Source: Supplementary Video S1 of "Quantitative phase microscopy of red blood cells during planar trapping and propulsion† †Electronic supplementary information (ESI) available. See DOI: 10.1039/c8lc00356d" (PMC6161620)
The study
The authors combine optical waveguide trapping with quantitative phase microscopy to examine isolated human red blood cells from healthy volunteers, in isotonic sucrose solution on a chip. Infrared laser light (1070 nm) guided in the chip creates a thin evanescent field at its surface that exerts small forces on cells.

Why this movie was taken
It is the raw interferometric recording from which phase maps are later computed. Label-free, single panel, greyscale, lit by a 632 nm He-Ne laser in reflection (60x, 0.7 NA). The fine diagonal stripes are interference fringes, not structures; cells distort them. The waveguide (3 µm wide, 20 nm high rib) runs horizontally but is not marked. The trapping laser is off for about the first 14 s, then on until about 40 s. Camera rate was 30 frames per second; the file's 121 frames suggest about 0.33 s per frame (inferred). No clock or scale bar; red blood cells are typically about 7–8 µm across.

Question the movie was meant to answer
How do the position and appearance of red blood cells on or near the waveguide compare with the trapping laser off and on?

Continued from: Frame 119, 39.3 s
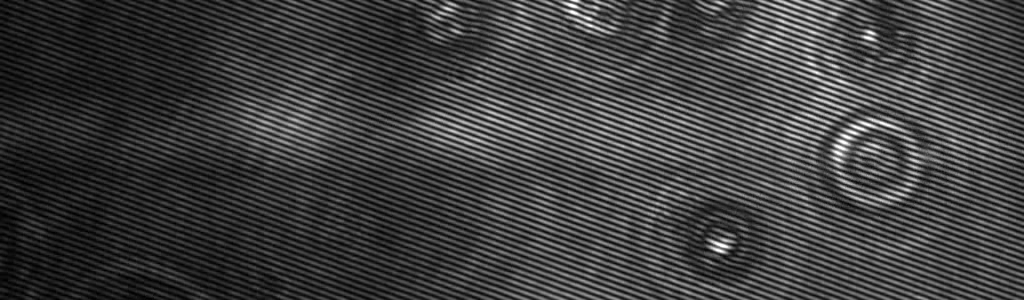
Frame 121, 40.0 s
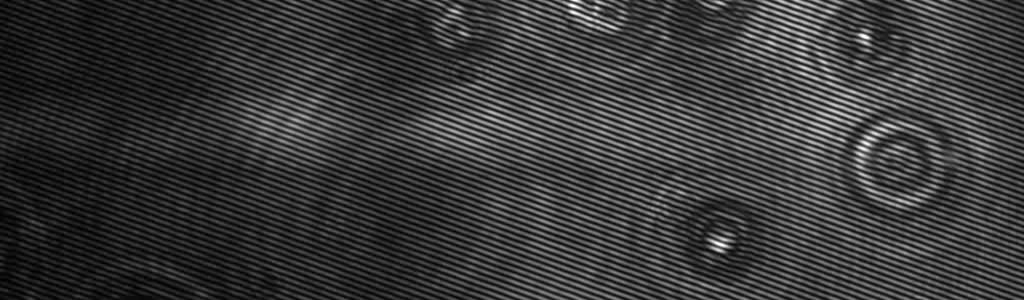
The captured red cell is still under optical push at 40.0 s, so the trapping laser has evidently not yet switched off. It advances about a quarter of its ring's diameter in 0.7 s, in two equal steps on the same line. That is still about 3 µm/s if the ring is cell-sized; without a force, drag would stop it almost at once. A faint glow stays at its leading edge and locally washes out the fringes. Light that does not interfere with the He-Ne beam would do this, which strengthens the guess that the cell is scattering guided infrared.

The runner moves past the far-right cell, which slips slightly backward and inward, so the runner does not drag it along. The lower cell's forward creep pauses, but 0.7 s is too short to tell a real stop from jitter. The upper compact cell edges forward, so over this brief interval the neighbours share no direction.

Both sides of the runner's ring dim, the leading side slightly more, partly with the general illumination. Its width shows no stretching.

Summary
A red cell's concentrated haemoglobin raises its refractive index above that of sucrose, so an evanescent field can pull it onto a waveguide and push it forward. With the trap off, the cells wandered independently in small, reversing steps, as Brownian motion would produce. At about 12.3–13 s the background light pattern shifted, one ringed cell's ring began to brighten and that cell broke away, so the laser probably came on then, slightly before the nominal 14 s. The cell moved sideways onto a line by about 14.7 s, then travelled along it until the movie ended at 40 s, covering roughly eight ring diameters in all. If the ring is cell-sized, its pace was about 2 µm/s at first, 2.7 µm/s from 18.7 to 21.3 s, 2 µm/s again until 30 s, then 2.4 µm/s and about 3 µm/s after 36 s. The guide edges drawn in the companion phase movie, taken as 3 µm apart, would make these speeds about a third lower. Drag stops such a cell almost at once without force, so the push must have been continuous, probably a few tenths of a piconewton. The runner passed the upper compact cell at about 25 s, the lower one at about 34 s and the far-right one at about 40 s, and captured none. The upper and lower cells nevertheless crept forward by about one cell width or more after switch-on, far more slowly than the runner, perhaps through weak drift.

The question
The movie answers the question clearly for position, but from one captured cell. Trap off (0–12 s), no cell keeps to a track; trap on, one cell moves onto a line and runs along it (compare 0.0, 20.0, 25.0, 31.0 and 40.0 s), while others stay off the guide. For appearance the answer is partial. Against its surroundings, the runner's outer ring roughly triples in brightness within 6 s of switch-on, tightens by about 3%, then fades from about 24 s to near its starting level, although the cell keeps running. The start suggests a change in height or tilt; the fade is partly shared by the upper compact cell, so focus or illumination may contribute. Raw fringes cannot establish shape, and no switch-off is seen, so release and reversibility remain untested.

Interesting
First, the captured cell keeps a nearly circular outline. In conventional optical tweezers, red cells turn edge-on (PMC9867239), so this one is probably lying flat on the chip. The companion phase movie shows a rim delaying light more than the centre before and after capture, which fits a dimpled cell better than a sphere. Its rim is uneven before capture and more even within about 5 s, as if a tilted cell were levelling. Phase maps at several focal heights, or confocal imaging of membrane-labelled cells, would test this.

Second, its speed changes in stretches along one track, by up to about half. Uneven guided power or friction between the cell's sugar coat and the chip could cause this. The changes are well above jitter, the cause unknown. Comparing beads with normal and neuraminidase-treated cells at the same positions would separate them; fast and slow stretches fixed in place for beads would implicate the guide.

Third, neighbouring cells differ: some compact and bright, others ringed. Low-salt sucrose may have produced mixed shapes, or the cells may sit at different heights. Confidence is low. Focus stacks and phase maps in sucrose versus saline would distinguish these.

